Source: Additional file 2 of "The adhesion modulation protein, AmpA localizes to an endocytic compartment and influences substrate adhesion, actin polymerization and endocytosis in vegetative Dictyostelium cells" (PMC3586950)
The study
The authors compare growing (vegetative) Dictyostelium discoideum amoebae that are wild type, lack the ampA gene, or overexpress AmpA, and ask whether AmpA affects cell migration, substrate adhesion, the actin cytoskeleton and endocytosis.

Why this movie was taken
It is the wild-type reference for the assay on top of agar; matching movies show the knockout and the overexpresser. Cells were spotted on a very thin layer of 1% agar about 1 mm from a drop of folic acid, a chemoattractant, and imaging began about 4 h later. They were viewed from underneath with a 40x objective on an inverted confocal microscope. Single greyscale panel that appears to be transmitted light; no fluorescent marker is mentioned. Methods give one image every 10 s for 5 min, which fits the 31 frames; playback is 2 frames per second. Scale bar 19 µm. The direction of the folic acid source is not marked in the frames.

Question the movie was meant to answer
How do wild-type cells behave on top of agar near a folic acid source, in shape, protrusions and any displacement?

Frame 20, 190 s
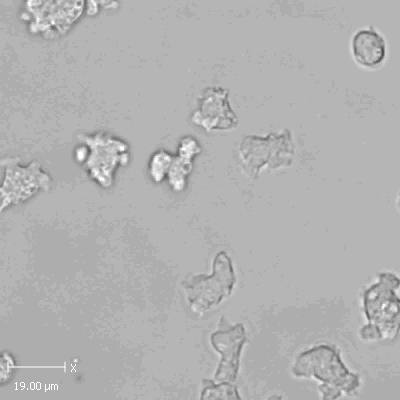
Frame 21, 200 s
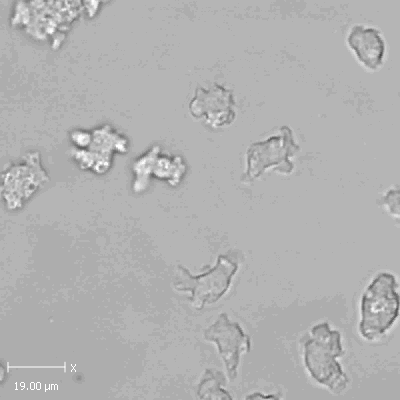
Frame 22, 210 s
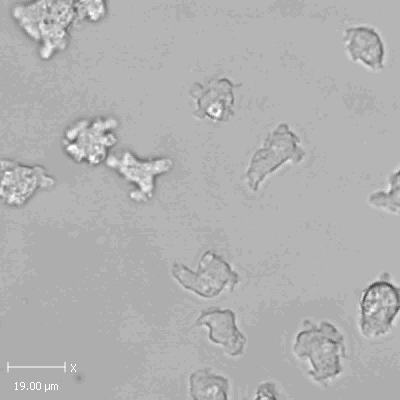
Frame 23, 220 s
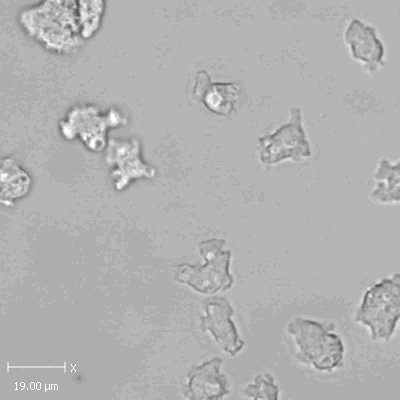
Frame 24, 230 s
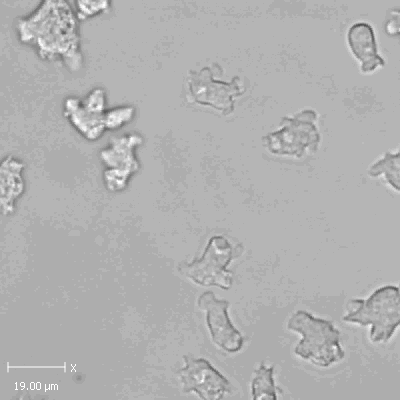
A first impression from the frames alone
Late in the movie, cells converge on two local meeting points from opposing directions instead of keeping one common heading. Seen: up to about 70 s the fully visible cells shift roughly the same way. From about 190 s the upper-left large cell comes down while the centre-left and lower central cells move up and across, and they meet at 260 s. On the other side, the middle cell moves diagonally toward the upper right, the right-edge cell moves inward, another cell enters from the top right, and by 280-300 s these lie together. One distant folate gradient would not by itself predict opposing approaches to two points. Inference: short-range attraction, folate sinks made by the cells' own folate breakdown, cohesion after chance encounters, or a local food remnant could all produce this. Random encounters in a crowded field remain possible, since only a few cells are involved.

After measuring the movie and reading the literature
Amoebae form two late groups, probably by chance
Two small groups of amoebae do form in the last 30 seconds of one movie, but most cells keep their usual heading and the measurements cannot tell chance meetings from a weak attraction.

The test this claim most needs, a bias toward neighbours before contact in a second wild-type on-agar movie, cannot be run: there is only one. What follows is one field, 17 hand-made tracks and two groups.

Wild-type Dictyostelium near folate were said to give up a common heading and converge on two points. The groups are real. No cluster of three or more cells exists in frames 14-27; two exist in frames 30-31, holding 7 of 13 tracked cells. At the upper left a large cell descends 11 µm while another climbs 22 µm; a third crosses to join them. But the heading is not replaced. It stays near 'up' (86°, 104°, 100°) while order falls from 0.74 to 0.44. The cell entering at the top right touches its neighbour and leaves. Three central cells met earlier, at about frames 9-16, and separated.

Evidence for attraction is mixed. In the claimed window cells do not head toward their nearest neighbour more than shuffled tracks (0.076 against 0.023, p=0.18; 11 cells). Pooled over the movie, p=0.008 (14 cells), but steps overlap; cell-level tests range from 0.005 to 0.09. Among named cells, four lean toward the nearest neighbour and one leans away.

I first proposed that cells entering from the edges create a false convergence. A matched simulation did not support this as the main cause: entrants should show +0.16 but show +0.45 (6 cells, p=0.10), and residents -0.04 but show -0.30 (5 cells, p=0.07). Most of that split comes from one cell trailing another, outside both claimed groups. Simulated attraction gives similar values, so the split cannot exclude attraction.

Without attraction, simulated fields of 13 cells end with two groups in 10% of runs; with attraction, 33%. The exact late onset is rare in both (0.7% and 0%). That favours attraction only modestly, for a pattern chosen after seeing it. Three other movies show no significant positive bias, weakly tested.

Folate sinks should repel rather than gather cells (inference; PMC7066204). Tail-following after contact is known (PMC7213982) and may hold some pairs together. Early cAMP signalling and uneven agar are untested.

The paper's Figure 1A already shows mixed headings, with 3 of 20 tracks ending on the opposite side, and a chemotactic index of 0.6. Encounters are not analysed in what I read. Chance meetings in a filling field remain the simplest account, at about 65%; the cause is not shown.

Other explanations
1. Weak short-range attraction (about 12%). For: pooled p=0.008; W covers 22.4 of about 23 µm to D; simulated attraction makes two groups in 33% of runs vs 10%. Against: late window p=0.18; D moves on average away from its nearest neighbour; 0 of 3 other movies; A/B/C separate.
2. Cohesion or tail-following after contact, as a contributor (about 30%, can coexist with chance). For: D-W in contact in 5 of frames 26-30, L-S frames 27-31, Q trailing P. Against: F-H and A/B/C come apart. Q behind P may be only two cells on one heading. It would not explain first approach.
3. Folate sinks from the cells' own deaminase (about 2%). Lower attractant near a neighbour should push cells apart (inference; self-made folate gradients, PMC7066204). Not tested.
4. Early cAMP aggregation after about 4 h off food on buffered agar (about 6%). For: timing. Against: no streaming seen, heading still up. Not tested.
5. Food remnant or uneven agar at upper left (about 5%). For: W, D and S are at times brighter (up to +10.4, +6.8, +7.1 grey levels). Against: L is not clearly brighter (+1.7 to -5.7), D and S also go negative; no particle seen. Not tested.
6. Edge selection: real in direction (simulated entrants +0.16) but too small to account for +0.45 with confidence.
7. Drift or splice: excluded as the cause.

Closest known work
PMC7213982 (opened, passages): nearest for the groups. Colliding Dictyostelium on non-nutrient agar either form tail-following pairs or do not. Same: contacts with lasting or brief outcomes. Different: a non-chemotactic mutant, after contact, no folate.
PMC3586950 (opened, passages): same movie and assay; WT speed 11.1 µm/min (12.8 here), weak directionality; no encounter analysis found.
PMC7066204 (opened, passages): cells degrade folate and steer by the gradient they make, under agarose; outward waves, not local meetings.
PMC4992739 (not opened, abstract opening in search only): models single cells altering their local attractant.
PMC5095227 (tried, unavailable): drivers of collective movement in Dictyostelium; no claim rests on it.
Left as new: only that two local groups formed in this one movie; no new mechanism.

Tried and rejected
Edge selection as the explanation, my first reading: a check gave entrants +0.33, but used 16 cells per field and a different definition of entrant; matched to the data it is +0.16 against +0.45, p=0.10, so it was dropped as the main cause. The 21% two-group figure from a check is likewise replaced by 10% at 13 cells. Within-entrant shuffling gave p<0.001, unexplained except that entry sides and the Q-P pair differ between cells. Selective joining of bright cells: rejected because L is not clearly bright. Leave-one-out late bias: p from 0.04 to 0.49. Random hard-core placement: WT end fraction in contact 0.50 vs 0.37, one frame, no test. KO, OE and under-agar tests use imperfect segmentation (debris in KO, split long cells under agar); KO bias is negative (-0.11). The dark-blotch drift check failed because cells cross it.

